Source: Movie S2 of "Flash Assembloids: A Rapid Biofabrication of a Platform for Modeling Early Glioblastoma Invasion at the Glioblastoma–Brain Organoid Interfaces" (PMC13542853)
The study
The authors pack human glioblastoma cells (U-87 MG line) at high density into small gel beads of 5% oxidized alginate (microgels). They place these in contact with mature dorsal forebrain organoids grown from human pluripotent stem cells, and study how tumour and brain-like tissue interact in culture.

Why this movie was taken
It is the live record of the co-culture, starting soon after microgel and organoid are put together in a well. Brightfield only, with no fluorescent marker; dense or thick material looks dark. The methods describe an IncuCyte SX5 at 4× magnification. Single panel, 14 frames; the printed clock runs from 0 h to 17 h (the methods state one image every 2 h, which does not fit exactly, so use the clock). Scale bar 1.00 mm; printed field 4.34 × 3.25 mm. No label in the frames says which body is the organoid and which is the microgel.

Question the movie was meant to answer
Do the gel bead, the cells and the organoid change in shape, position or contact with each other during the first hours of co-culture, and if so when and where?

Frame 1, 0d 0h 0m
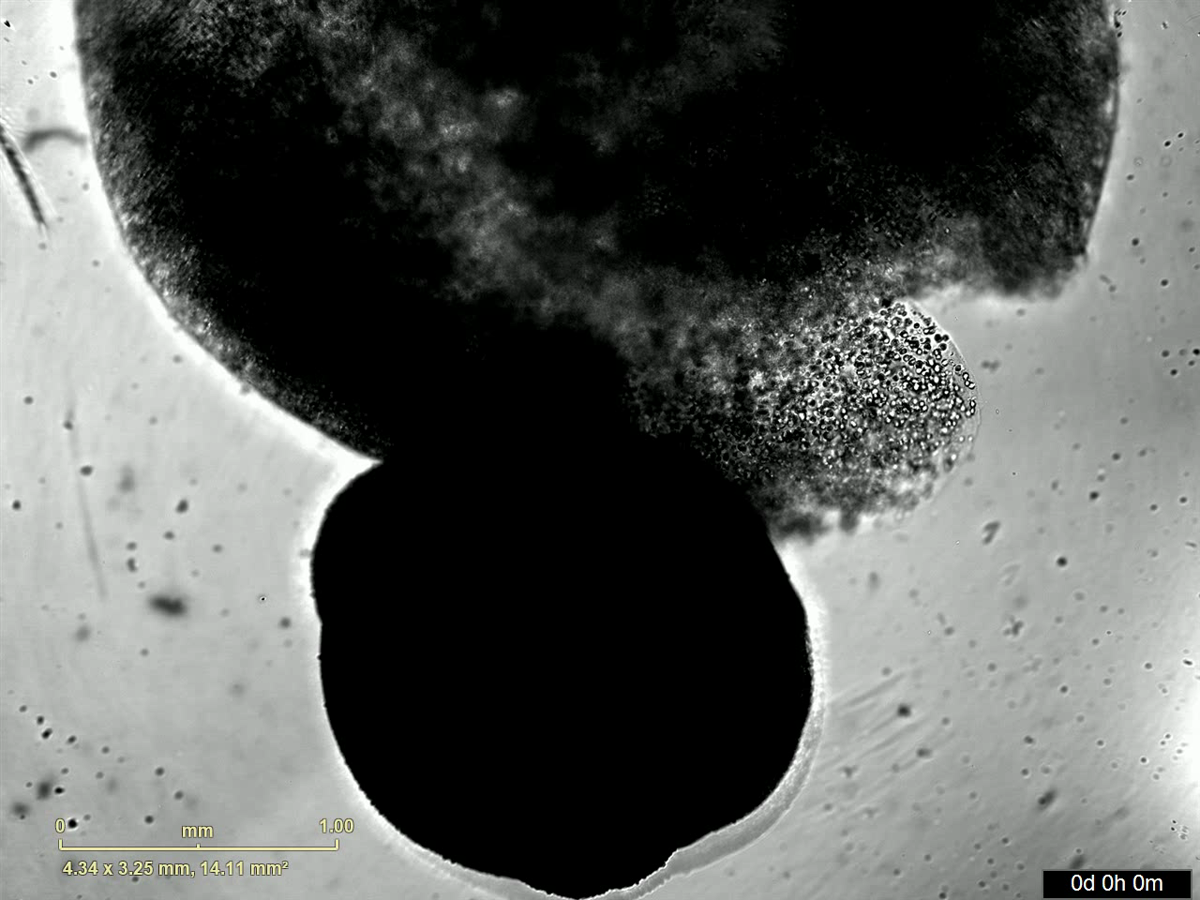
Two living tissues have just been placed together, and they are so far neighbours rather than one structure. The compact, opaque, gently lobed body about 1.8 mm across is most likely the forebrain organoid, in which tightly packed neural cells and their processes block the light. The larger granular body, about 3.7 mm wide and running out of the field, is probably the alginate microgel. The best evidence is its thin side lobe, where many separate, round, refractile cells sit inside a smooth, clear boundary, as expected for U-87 cells held in a gel.

Unmodified alginate offers cells almost no integrin-binding sites, so embedded cells usually stay round. Oxidation makes the polymer easier to break down, which should eventually let tumour cells touch, pull on one another, and reach the organoid. The experiment asks whether gel loosening, cell contraction or adhesion reshapes this pair within hours.

At 0 h the microgel edge is smooth and meets the organoid at a sharp notch, with no visible cell outgrowth or bridging tissue. The two overlap in projection, so actual adhesion cannot be judged. The dense microgel interior could reflect cell packing, thickness or both. Scattered particles in the medium may be loose cells or debris.

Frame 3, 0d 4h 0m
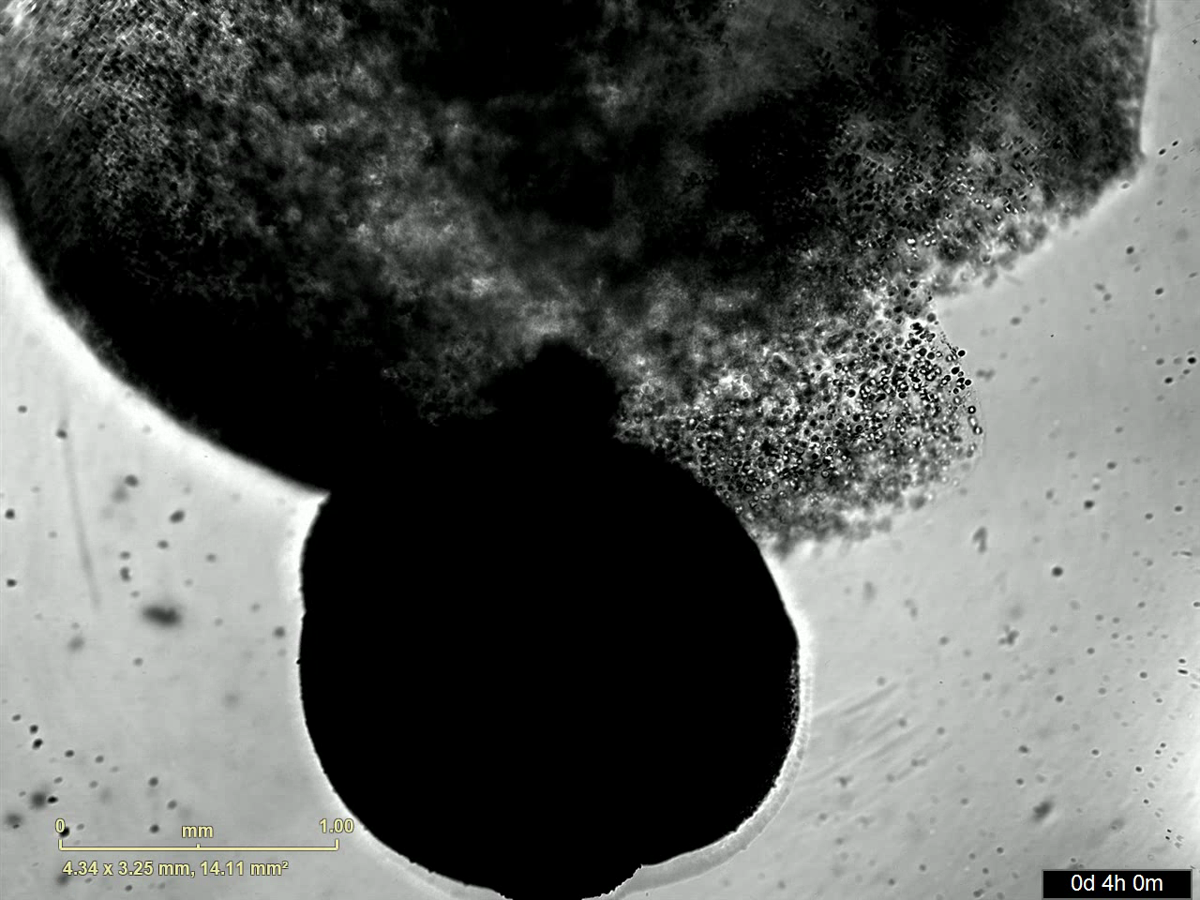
The loosely held tumour gel is shifting and spreading over the organoid, which keeps its shape. The main gel mass has broadened by at least 0.4 mm, passing out of the field on one side, and its contact corner has slid about 0.2 mm along the organoid. Most of this happened after 2 h. The gel has also become more translucent: single cells are now resolved deep inside it, and a dark knob bordering the organoid shows through. It could be an upper lobe of the organoid or a dense clump of tumour material resting against it.

Thinner, less crowded gel would explain both changes. Because visible cells remain round, passive relaxation is more likely than cell pulling. The gel may be sagging, or swelling as its calcium crosslinks exchange with ions in the medium. In another study, oxidized-alginate microgels kept their form in calcium chloride but had disappeared after a day in phosphate-buffered saline (PMC12697820). Tilting or rolling could contribute, since the far corner retreats while the side lobe's tip stays put and the spreading edge loses its granular rim.

No cells visibly cross into the organoid, and neither contraction nor adhesion is evident yet.

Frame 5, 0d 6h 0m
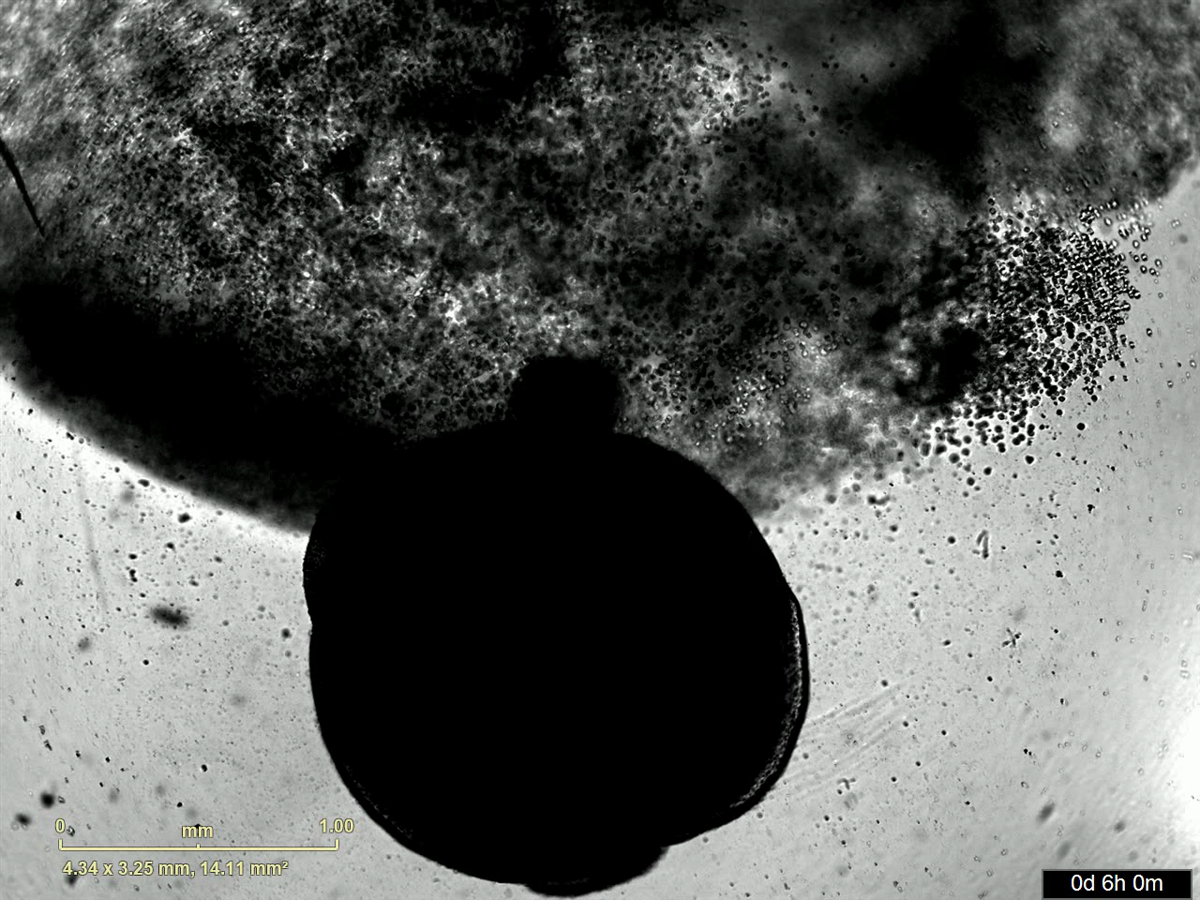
The tumour gel is losing its containment on the side-lobe flank, and this happens abruptly. Until 5 h the lobe keeps its shape and the gel creeps slowly. By 6 h the lobe and its clear boundary are gone, and round, separate cells lie scattered along an open edge, with the outermost at least 0.6 mm beyond the lobe's former tip. The gel now spans the whole field, and single cells can be resolved through much of it.

A weakened alginate network, losing calcium or polymer strands, could yield suddenly and let cells slump onto the well floor. A bump or medium flow might have helped. The cells' round shape argues against migration. Focus also shifted, so the extra particles cannot be counted as newly released cells.

The gel advances about 0.15 mm along one side of the organoid but recedes similarly on the other, suggesting slip or rotation rather than growing attachment. The organoid itself moves only about 0.03 mm and turns by roughly 5°, toward the flank where the gel advances. Its knob does not clearly share this small turn, so whether the knob belongs to the organoid stays open.

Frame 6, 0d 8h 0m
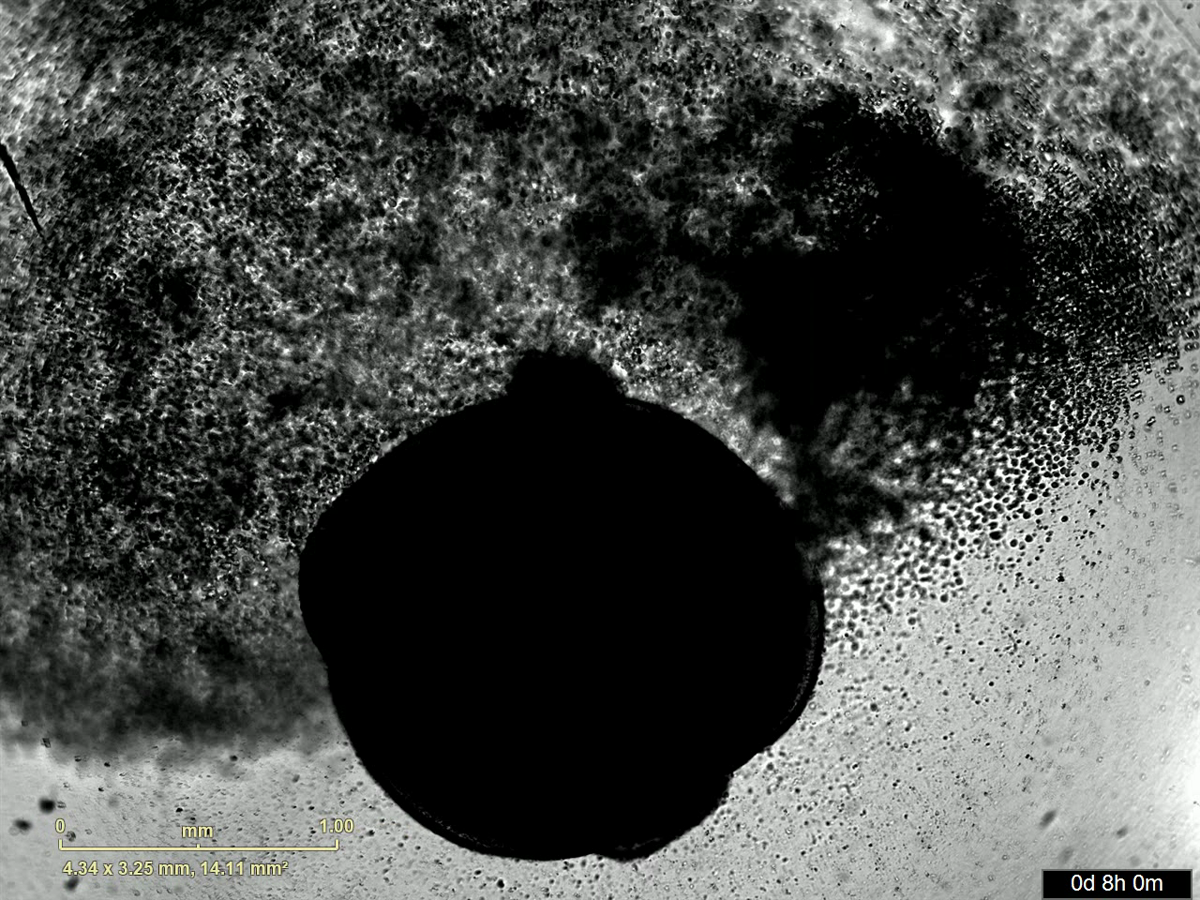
The tumour gel has given way and now flows around the organoid rather than resting against one side, and the organoid turns with it. On the flank that still had a thick, smooth rim at 6 h, that dense margin is gone. A thinner, granular sheet of cells has advanced about 0.7 mm along the organoid and over 1 mm farther out. On the opposite flank, loose round cells have spread about 0.5 mm along the organoid. The earlier recession on one side was therefore transient. A dense clump now lies beside the organoid where translucent gel was at 6 h, so packed material has probably settled unevenly.

Fixed marks on the well stay put, so this is real movement, and hundreds of micrometres per hour is too fast for crawling: reported glioma speeds are about 0.1–0.4 µm/min, or 7–23 µm/h (PMC13267613). A weakened alginate network slumping under gravity is the likeliest cause, although rolling of the bead or disturbance could contribute.

The organoid moves about 0.12 mm toward the main mass and rotates by about 17° as a rigid body, its notches travelling round together. Its side next to the collapsed rim moves the way the sheet swept past, which suggests drag. The knob does not turn with it, so it is probably not a rigid part of the organoid. Contact is broader, but adhesion and invasion remain unproven.

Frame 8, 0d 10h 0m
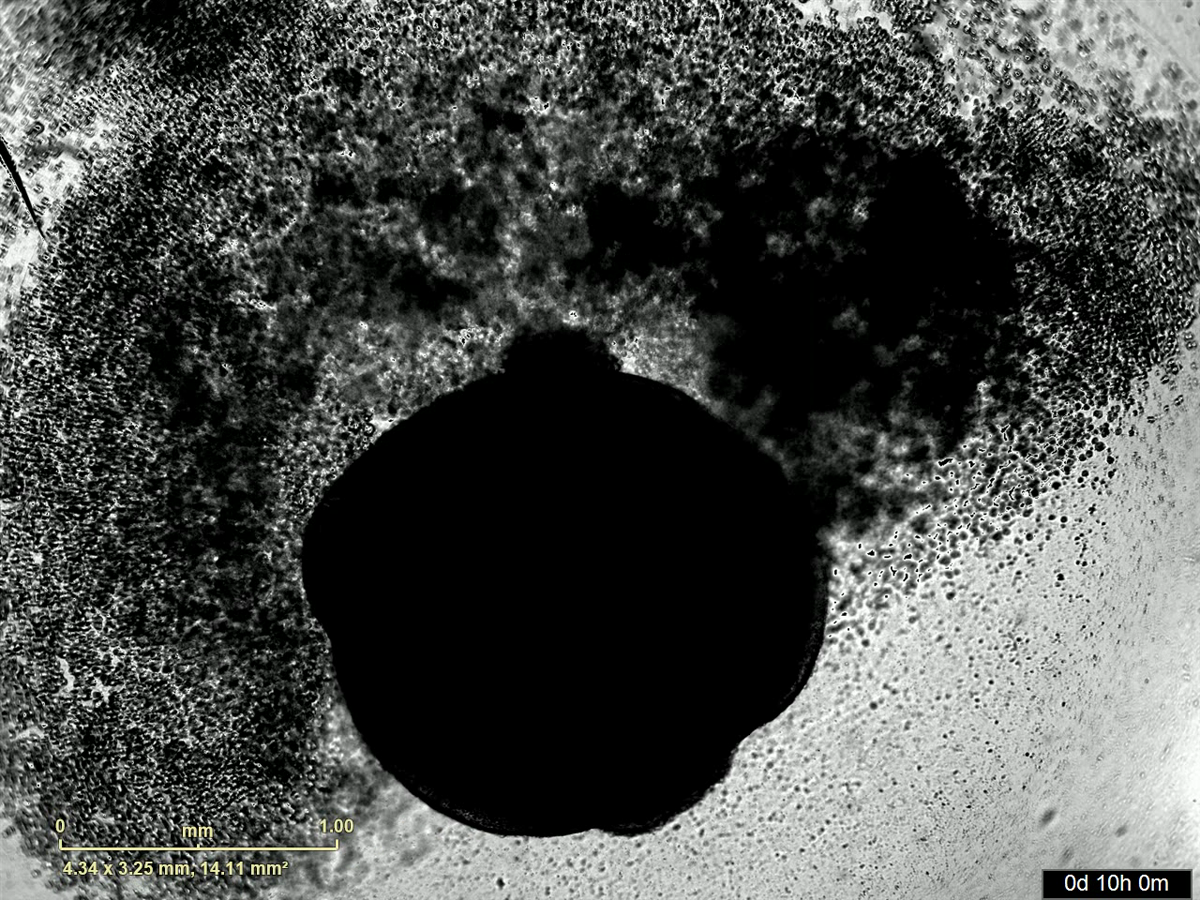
The tumour material keeps spilling around the organoid, but only on one flank. There the front advances at least 0.5 mm and leaves the field, while the loose-cell fringe on the opposite flank stalls. Many cells in the advancing sheet now come into sharp focus together, so they have probably settled into a layer near the well floor, as expected if weakened gel is slumping.

The sheet is also becoming uneven. Small cell-free gaps open within it, a clear area appears beside the fixed mark on the well, and a darker band of cells lies parallel to the organoid. The large dense clump is breaking into patches. Passive thinning and flow could do this, but cells gathering through new contacts is possible.

The compact organoid has stopped turning and now only slides toward the gel's main mass, by about 0.08 mm, with its knob moving alongside. The slide slows, from about 0.05 mm in the first hour to 0.03 mm in the second, as the collapse loses pace. That favours drag from the rearranging gel, though early cell pulling is not excluded and adhesion remains unproven.

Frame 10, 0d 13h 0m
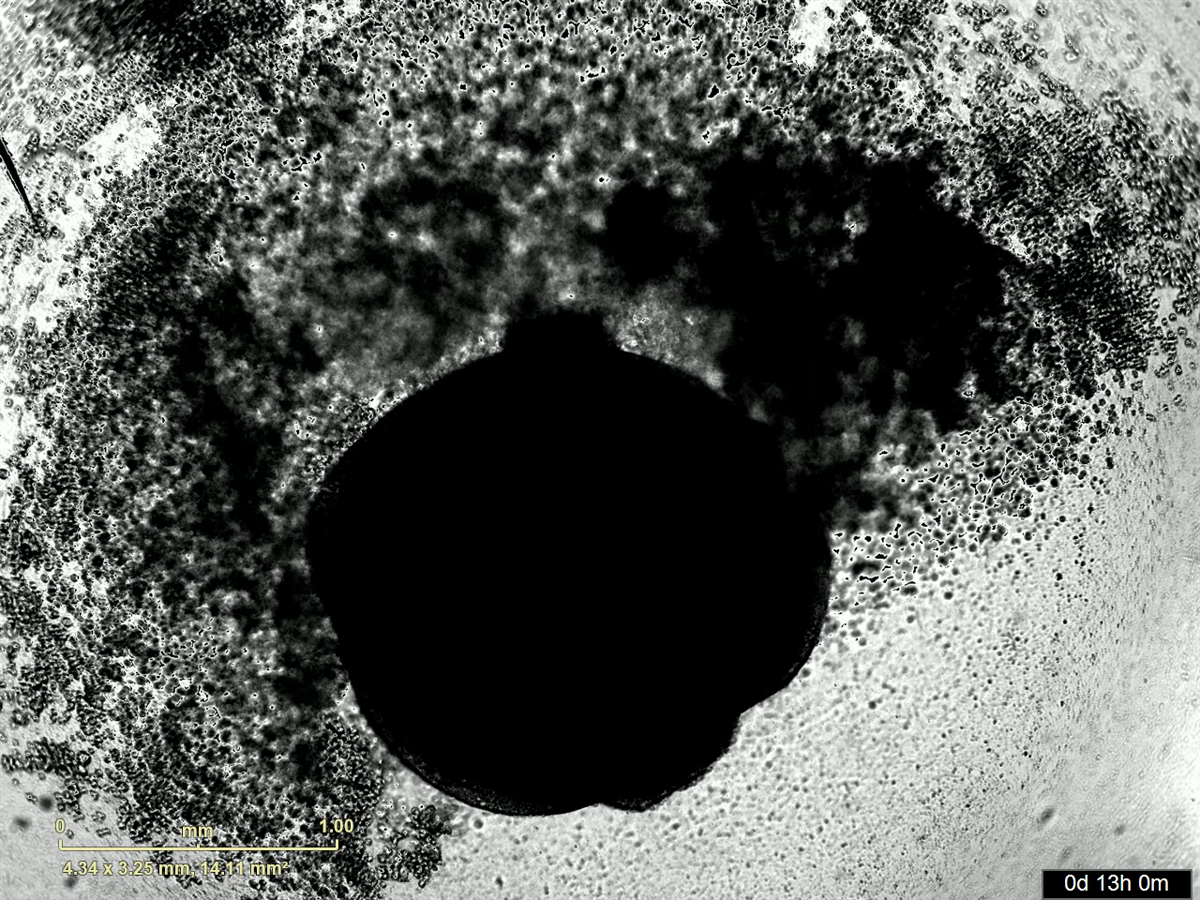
The tumour material switches from spreading to breaking up and drawing inward, the first pattern here that favours cell pulling over slumping. By 12 h the sheet that ran out of the field has opened into clumps separated by bare gaps, and by 13 h the gaps are wider. Its margin beside the fixed mark has retreated about 0.15 mm toward the main mass, and the opposite outer flank is also patchier and slightly retracted. Draining or sagging gel should mostly carry cells outward, so cells released from weakened alginate are probably touching, adhering and gathering. In the study's companion movie, similar cell-rich material with no organoid in view also opens into gaps and draws inward, so this behaviour need not depend on the organoid. Gel flow or disturbance could still contribute, and focus changes exaggerate the coarser texture.

Distinct cell clumps now stand along the organoid's far flank, where only blurred material was visible before. The compact organoid moves another 0.08 mm into the main mass, knob included, with no obvious shape change. At just under 0.03 mm/h this is slower than before the sheet began to draw in, so gathering does not visibly speed it up; traction is possible but not shown. Neither attachment nor invasion is evident. The loose-cell fringe barely moves, so the inward movement is uneven.

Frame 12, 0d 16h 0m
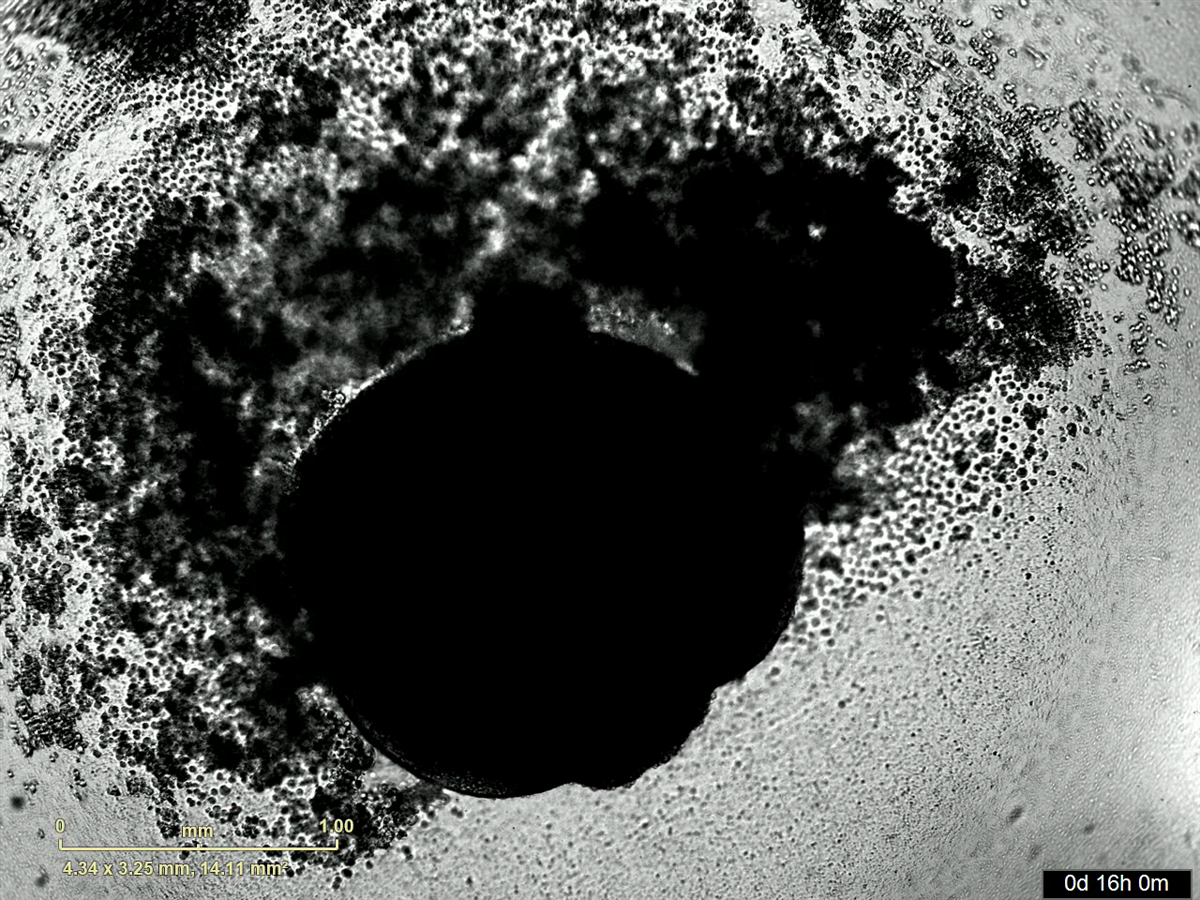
The tumour material is now compacting as well as breaking up, which strengthens the case that cells are pulling together. The field itself has slipped about 0.11 mm, as marks on the well show, so the values here are corrected for this. The separate dense patches beside the organoid's knob have merged into one darker mass. Its outer flank has drawn inward by roughly 0.05–0.1 mm, as has the margin on the opposite flank. Clusters beyond the mass are left stranded across a clear gap, probably because some cells hold to the well or neighbours while others are pulled away. Slumping alone should not concentrate material this way, though settling and focus may exaggerate the darkening.

The organoid moves only about 0.05 mm toward the mass, at a slow and even 0.02 mm/h, without turning or clear reshaping. Clumps along its far flank shift similarly. Shared movement suggests mechanical coupling, perhaps adhesion. The round-cell fringe does not advance along the organoid, and no invasion is visible.

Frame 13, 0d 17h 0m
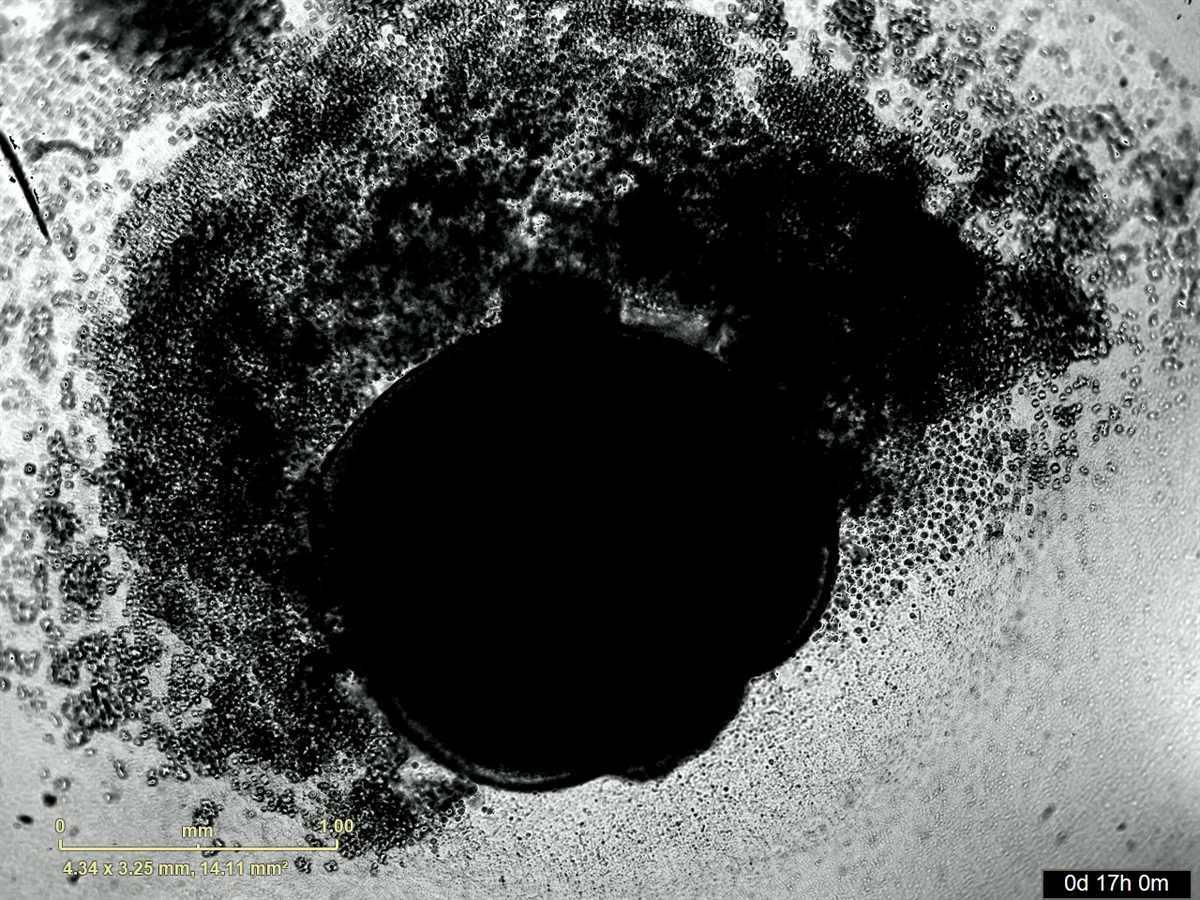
The assembly changes little in this hour, but it has not clearly stopped: the slow inward drift continues at about its earlier pace. The whole view slips about 0.12 mm, as marks on the well show. Once this is removed, the organoid and its knob move about 0.02–0.03 mm farther toward the mass, and patches of tumour material move inward by around 0.01 mm. These steps are close to the measuring limit but match the hourly rates over the preceding few hours. The dense tumour mass and the clear gap separating it from the stranded clusters persist, so the rearranged state is holding rather than springing back or slumping further.

The tumour sheet looks more finely granular and continuous, but focus has moved, blurring the outlying cells while sharpening those inside. The earlier breaking-up within the main mass was therefore probably overstated, although the outer gaps are real.

Cells in the loose fringe remain round, with no visible spreading or processes. The organoid keeps its width and lobes. Tumour material now surrounds much of it, but adhesion is only plausible and invasion is not shown.

